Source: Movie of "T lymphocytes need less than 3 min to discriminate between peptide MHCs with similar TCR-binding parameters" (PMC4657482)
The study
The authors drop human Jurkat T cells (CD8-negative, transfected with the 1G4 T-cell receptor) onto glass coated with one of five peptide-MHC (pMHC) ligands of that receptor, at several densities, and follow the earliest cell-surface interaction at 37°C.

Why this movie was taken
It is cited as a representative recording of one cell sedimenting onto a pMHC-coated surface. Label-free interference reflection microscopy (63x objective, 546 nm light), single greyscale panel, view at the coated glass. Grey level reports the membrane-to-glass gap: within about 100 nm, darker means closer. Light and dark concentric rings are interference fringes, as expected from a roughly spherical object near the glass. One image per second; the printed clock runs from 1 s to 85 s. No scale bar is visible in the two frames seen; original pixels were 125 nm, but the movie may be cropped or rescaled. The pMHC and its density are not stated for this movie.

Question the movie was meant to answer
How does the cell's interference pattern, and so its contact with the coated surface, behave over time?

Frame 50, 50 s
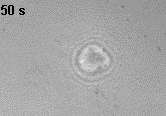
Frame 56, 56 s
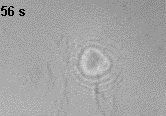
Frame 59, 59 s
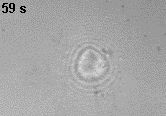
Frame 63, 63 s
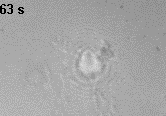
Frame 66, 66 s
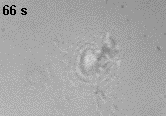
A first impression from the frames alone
Lasting adhesion starts at an eccentric, revisited point while the cell's lowest broad membrane never seeds contact. Seen: a small dark spot stands at the cell edge from 45 to 51 s. It fades at 52 s while specks are still sharp, is absent to 56 s, and returns at essentially the same place on the glass from 57 s. From 61 s it grows into the permanent contact. The much larger central underside stays grey or bright for 30 s or more and then lifts. Established: microvillus tips can cross the glycocalyx barrier, and TCR-pMHC needs about a 15 nm gap. Inference: capture is nucleated by one narrow process, not by the dome settling. Returning to the same glass position although the cell body shifted suggests an unseen residual tether, a process that keeps probing one place, or a local hot spot of ligand.

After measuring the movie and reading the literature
T cell re-touches one spot, then spreads
In the one cell recorded, a small off-centre dark spot on the glass side of a T cell appears, fades, reappears within about a pixel of the same place, and grows into the lasting contact, although the first appearance is not proven to be true contact.

This is one cell in one movie. Whether the first dark spot was molecular contact, and what held it, cannot be tested here: there is no membrane or ligand label, no second wavelength and no control movie.

A T cell settling on ligand-coated glass must bring its receptors very close before it can spread. This cell's lasting contact grows from one small, off-centre place, which had already gone dark once. After registration on the glass specks, the spots at 45-51 s and 57-61 s lie 0.8 pixel apart while the fringe centre moved about six pixels. A search not tied to the site finds the same point darkest in 7 of 7 frames of the first episode and 4 of 5 of the second. At 52-53 s the spot fades more than blur predicts; at 54-56 s focus is too poor to say it was wholly gone. From 57 s it deepens and grows while the dome centre brightens. No visible particle lay there beforehand. The observation is therefore confirmed.

The interpretation is only partly supported. Returning to one place is not special by itself: of five fixed dark sites at 43-64 s, three recur, and two of those are ordinary fringes that seed nothing. The first episode is no darker than fringes elsewhere. It is set apart by being the only persistent site under the strictest threshold and by standing 3.4-4.3 SD below its ring at 45-50 s. "The central membrane never seeds contact" holds up to 66 s in this one cell and no further.

The first reader thought any tether unseen. A bright slender process is in fact visible beside the future site at 28-45 s, and the fringe centre closed on that site and then slowed. The process is not followed through 46-57 s and its direction only partly matches later growth, so guidance by it is a suggestion. The authors' remark that these Jurkat cells deform their whole membrane at contacts speaks against a simple narrow process.

The paper reports transient contacts before spreading and plots two bumps before lasting growth; Figs 4-7 give population values only. The nearest opened study, from the same group, found contact tips that move little sideways but fluctuate towards and away from the surface, so a repeat touch is expected. Jurkat contacts growing from microvillus tips are also known. What remains new is small: in one cell, the returning site is the seed. Many labelled cells imaged at two wavelengths would show whether process feet predict the seed.

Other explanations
1. The first spot is only a local fringe dip, and only the second landing is contact (about 20%). For: fringe-level depth; two of the other four fixed dark sites also recur. Against: it is the only persistent site below -24, and 3.4-4.3 SD darker than its ring at 45-50 s.
2. Contact never fully released; focus loss exaggerated the gap (about 15%). For: specks at half contrast at 54-56 s. Against: weaker than the blur control predicts at 52-53 s.
3. Ligand-rich patch or transparent debris on the glass (about 12%). For: fixed on the glass. Against: nothing visible at 1-24 s; a pMHC patch would be invisible, so this is not excluded.
4. Registration, compression or splicing artefact (about 3%). Against: specks register and frame differences are even; only about 10 grey levels are stored.

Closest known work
Nearest: PMC4361759 (same group, passages read). T-cell contact tips about 0.4 µm wide, lasting under 1 s to a minute or more, with limited lateral and marked normal motion; spreading after 30-40 contacts. It makes repeat touching at one place expected. What is left as new: in one Jurkat cell the returning site is also the seed of lasting contact, with a bright process nearby beforehand.
- PMC4657482 (source, opened): transient contacts before spreading; position not analysed.
- PMC5821895 (passages read): Jurkat first contacts at microvillus tips grow from about 150 nm to about 2 µm in 40 s; same growth from a point, no return described in the passages read.
- PMC10036606 (passages read): 1G4 Jurkat microvillar tips move in and out, then close contacts persist, then spreading; on bilayers.
- PMC7922487 (same group, passages read): same IRM assay, contact area only.
- PMC7281675 (passages read): platelets, transient filopodia before lamellipodial spreading.
- PMC8222282 (abstract in search only): brief microvillar contacts can induce calcium influx.

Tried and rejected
- Reuse of a site as proof by itself: rejected; 3 of 5 fixed dark sites recur at 43-64 s, 1 of 3 seeds contact.
- Pure focus artefact for the fade: rejected at 52-53 s, open at 54-56 s.
- Visible particle before arrival: none.
- Proving first-episode contact from grey level: failed.
- Identifying the movie with Fig 2B: late-growth correlation about 0.98, but any monotonic growth would correlate, step-to-step correlations are only about 0.2-0.5, and a matching pair of early bumps was not recovered at the stricter thresholds.
- Angular match of early process and later dark arms: partial only.
- Scale from ring spacing: local radius near 10 µm at 125 nm/px, larger than expected for a round Jurkat cell; scale unconfirmed.
- "Dome lifts": the brightening is seen, the direction of movement is ambiguous at one wavelength.

